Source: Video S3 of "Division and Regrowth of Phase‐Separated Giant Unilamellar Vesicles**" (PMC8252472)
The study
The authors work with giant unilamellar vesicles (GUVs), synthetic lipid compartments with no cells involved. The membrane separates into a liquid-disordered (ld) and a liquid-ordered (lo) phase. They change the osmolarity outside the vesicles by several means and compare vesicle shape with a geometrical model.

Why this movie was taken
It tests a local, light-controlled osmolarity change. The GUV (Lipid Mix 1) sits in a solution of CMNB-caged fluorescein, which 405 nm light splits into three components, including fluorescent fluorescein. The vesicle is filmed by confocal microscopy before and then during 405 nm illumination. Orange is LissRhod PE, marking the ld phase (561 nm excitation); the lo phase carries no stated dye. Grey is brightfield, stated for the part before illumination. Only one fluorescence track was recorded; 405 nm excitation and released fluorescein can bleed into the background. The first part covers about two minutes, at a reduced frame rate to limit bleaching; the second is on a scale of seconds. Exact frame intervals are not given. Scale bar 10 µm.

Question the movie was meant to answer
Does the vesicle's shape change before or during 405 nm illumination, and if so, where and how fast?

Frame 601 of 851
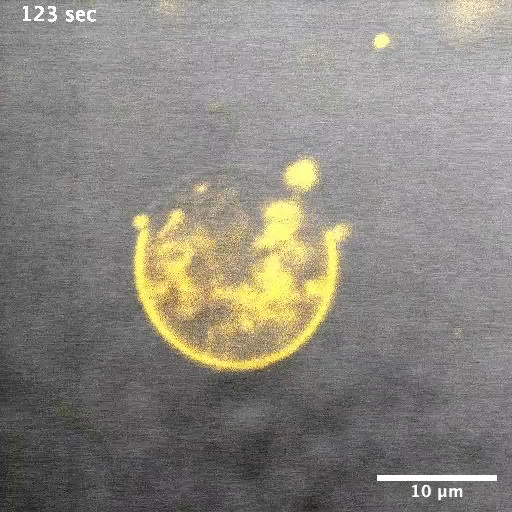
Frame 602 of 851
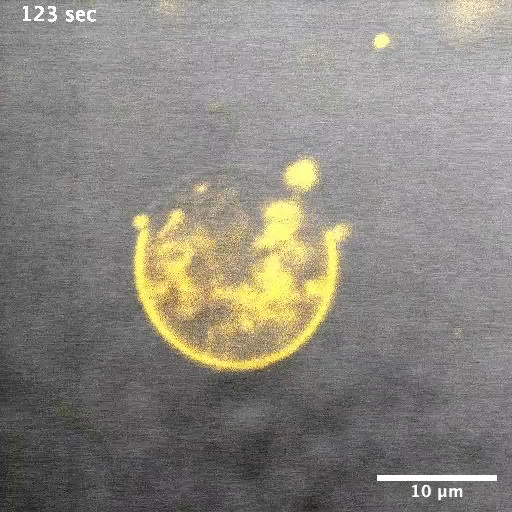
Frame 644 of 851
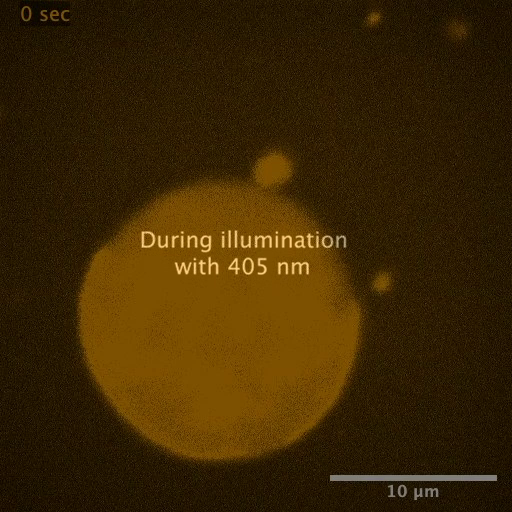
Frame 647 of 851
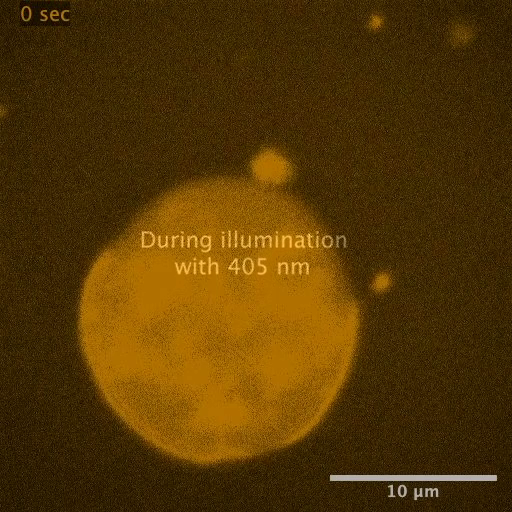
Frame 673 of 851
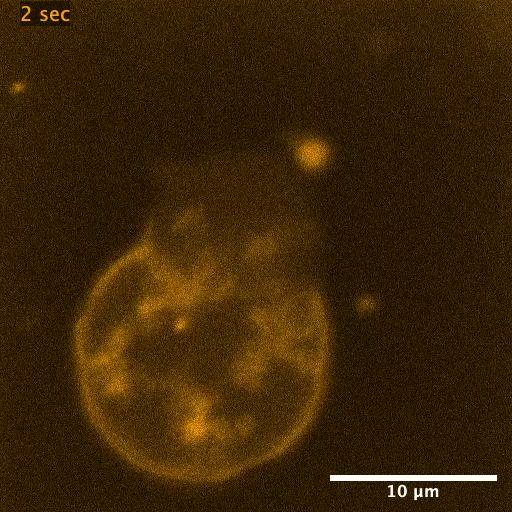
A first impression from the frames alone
The final spheres need more membrane area, and the surplus lies in the ld phase. Seen: a vesicle about 17 µm across becomes spheres about 16 µm and 9-9.5 µm across. Calculated: the two spheres need about 15-25% more area than the starting sphere while holding roughly its volume. The lo compartment matches its original cap, but the ld sphere exceeds the roughly 14 µm expected. Established: bilayers cannot stretch this much. Inference: the ld wall gained lipid from hidden folds, tubes or lumenal membranes, or photo-oxidation enlarged its lipids. If so, light may drive division by adding area to one phase and not only by removing water. Off-equatorial sections at the start would inflate the apparent gain.

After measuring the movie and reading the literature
Light-split vesicle seems to gain membrane
In the one vesicle filmed splitting under light, the two daughters together seemed to need about a fifth more membrane than the parent showed while holding about the same volume, but no three-dimensional image exists, so a parent filmed off its widest plane could mimic this and the cause is untested.

The tests that would decide this claim cannot be run here: there is no z-stack, no volume marker and only one light-divided vesicle to measure. What follows is a budget from single sections of that vesicle.

The vesicle begins as a sphere with an undyed liquid-ordered (lo) cap and a dyed liquid-disordered (ld) remainder. Within seconds of 405 nm light it becomes two spheres. The paper attributes this to water leaving while membrane area stays fixed.

The apparent sizes fit that poorly. The parent's outer diameter is about 16.8 um on both sides of the cut. The daughters are about 15.8 um (ld) and 9.1-9.65 um (lo). With assumed errors, total area is x1.21 (1.11-1.32) and volume x1.02 (0.90-1.16). With the measured arc the excess is in the ld daughter, x1.27; with the authors' lipid ratio the lo sphere would fall short of its cap instead of matching it. One evaporation vesicle, measured partly by eye, gives area x0.98 at frame 701 but nearer 0.9 later, and the paper's own single-section areas scatter by up to about 15%. The excess is thus outside my error model but not far outside the method's scatter.

A separate argument points the same way. Full uncaging adds 3.46 mM of solute; for a wide assumed range of permeability, osmosis removes at most about 3% of the volume in seven seconds, or 10% with a 13 mM step. Fixed-area division needs 25-28%. The authors calculate 1.27 against 1.37 needed and invoke local concentration differences.

The likeliest source would be ld-dyed membrane in the lumen. Its mean signal falls relative to the rim (0.92 to about 0.38), but its brightest structures do not, and light without CMNB does not divide a vesicle with similar lumenal membrane. Lipid expansion alone seems too small: the nearest measured case is about 5%.

An equally good rival is geometry. A parent imaged about 3.7 um off its equator, with a tilted axis, would restore conserved area, and the parent did look larger after a focus change. It still needs fast water loss, perhaps through pores; Figure S11a,b is suggestive of ld leakage, Figures S11c and S12 are not.

The paper measures area only for enzyme-driven vesicles; light-divided ones get only a division parameter. Light-driven area gain, peroxidation-assisted division and nanotube reservoirs are known. Left as new is a possible ld area excess in one vesicle, cause untested.

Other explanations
1. Parent cut off its equator, area conserved, about 35%, level with the best guess. Needs a true diameter of about 17.7 um (16.8-18.5) and an offset of about 3.7 um (2.7-4.5); matching both caps also needs the axis tilted by roughly 25-30 degrees (hand geometry). For: free-floating vesicle, no z-stack, parent grew from about 16.1 to 16.8 um with a focus change. Against: large offset, rim sharp at 577-601, and it still needs 25-28% volume loss in 7 s.
2. Fast volume loss through light-opened pores in the ld membrane: a way to supply rival 1's volume loss, included above. In Figure S11a,b (2 vesicles) the lumen is darker than background at start; at the end the marked ld sphere matches background while the lo sphere stays dark. Against: bleaching and bleed-through not excluded; in S11c the lumen already matches background at start; a DOPC vesicle excludes fluorescein after 1 s of light. In this movie the lumen is not darker than background, so leakage cannot be judged.
3. Photo-oxidation or dye insertion expanding ld lipids alone, about 10%. The nearest measured light-driven expansion is 4-5%. Figure S13 argues against 405 nm with LissRhod alone, not against fluorescein or CMNB products.
4. Residual edge, display or scale error, about 10%: both sides of the cut give 16.8 um and a blur term was included.
5. Osmotic deflation alone, with none of the above, about 10%. Low if only full uncaging acts, but local concentration and the true permeability are unmeasured; the paper's no-CMNB control supports a need for uncaging.

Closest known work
PMC6096984 (opened), nearest: light plus a water-soluble azobenzene raises GUV area by about 4-5% and causes budding in 4-15 s. Same: light-driven area gain and budding in seconds. Differs: reversible photoswitch, no line-tension fission, much smaller gain.
PMC8323123 (opened; same group): 405 nm and chlorin e6 give lipid peroxidation, outer-leaflet area increase, pores and division within seconds. Differs: added photosensitiser, prior osmotic deflation, attributed to spontaneous curvature.
PMC6081385 (opened): deflation excess area stored in inward nanotubes of electroformed GUVs. Differs: storage, not light-triggered release.
PMC11187966 (abstract only): UV-generated area stored in nanotubes. PMC10859933 (abstract only): area regulation under osmotic cycles.
What would be new, if real: an area excess on the ld side in a division credited to osmosis; one vesicle only.

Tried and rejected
Figure S11 as area replicates: rejected, ld circles look like identical drawn guides; taken at face value, S11a would give less area, not more. Fluorescein exclusion as a leak test in the movie: uninformative. Background during light falls from 67 to 31 grey levels, so the movie does not itself show fluorescein build-up. Automatic lo fit in S1: failed by locking onto the ld ring, value read by eye. Ring-peak fit of the parent: not used, the thick bright rim appears to pull the peak inward; outer edge used instead. S2 as control: starts deformed. Scale change at the cut: rejected. Searches for the same result in phase-separated vesicles found none. Water permeability not sourced, so a wide range was assumed.

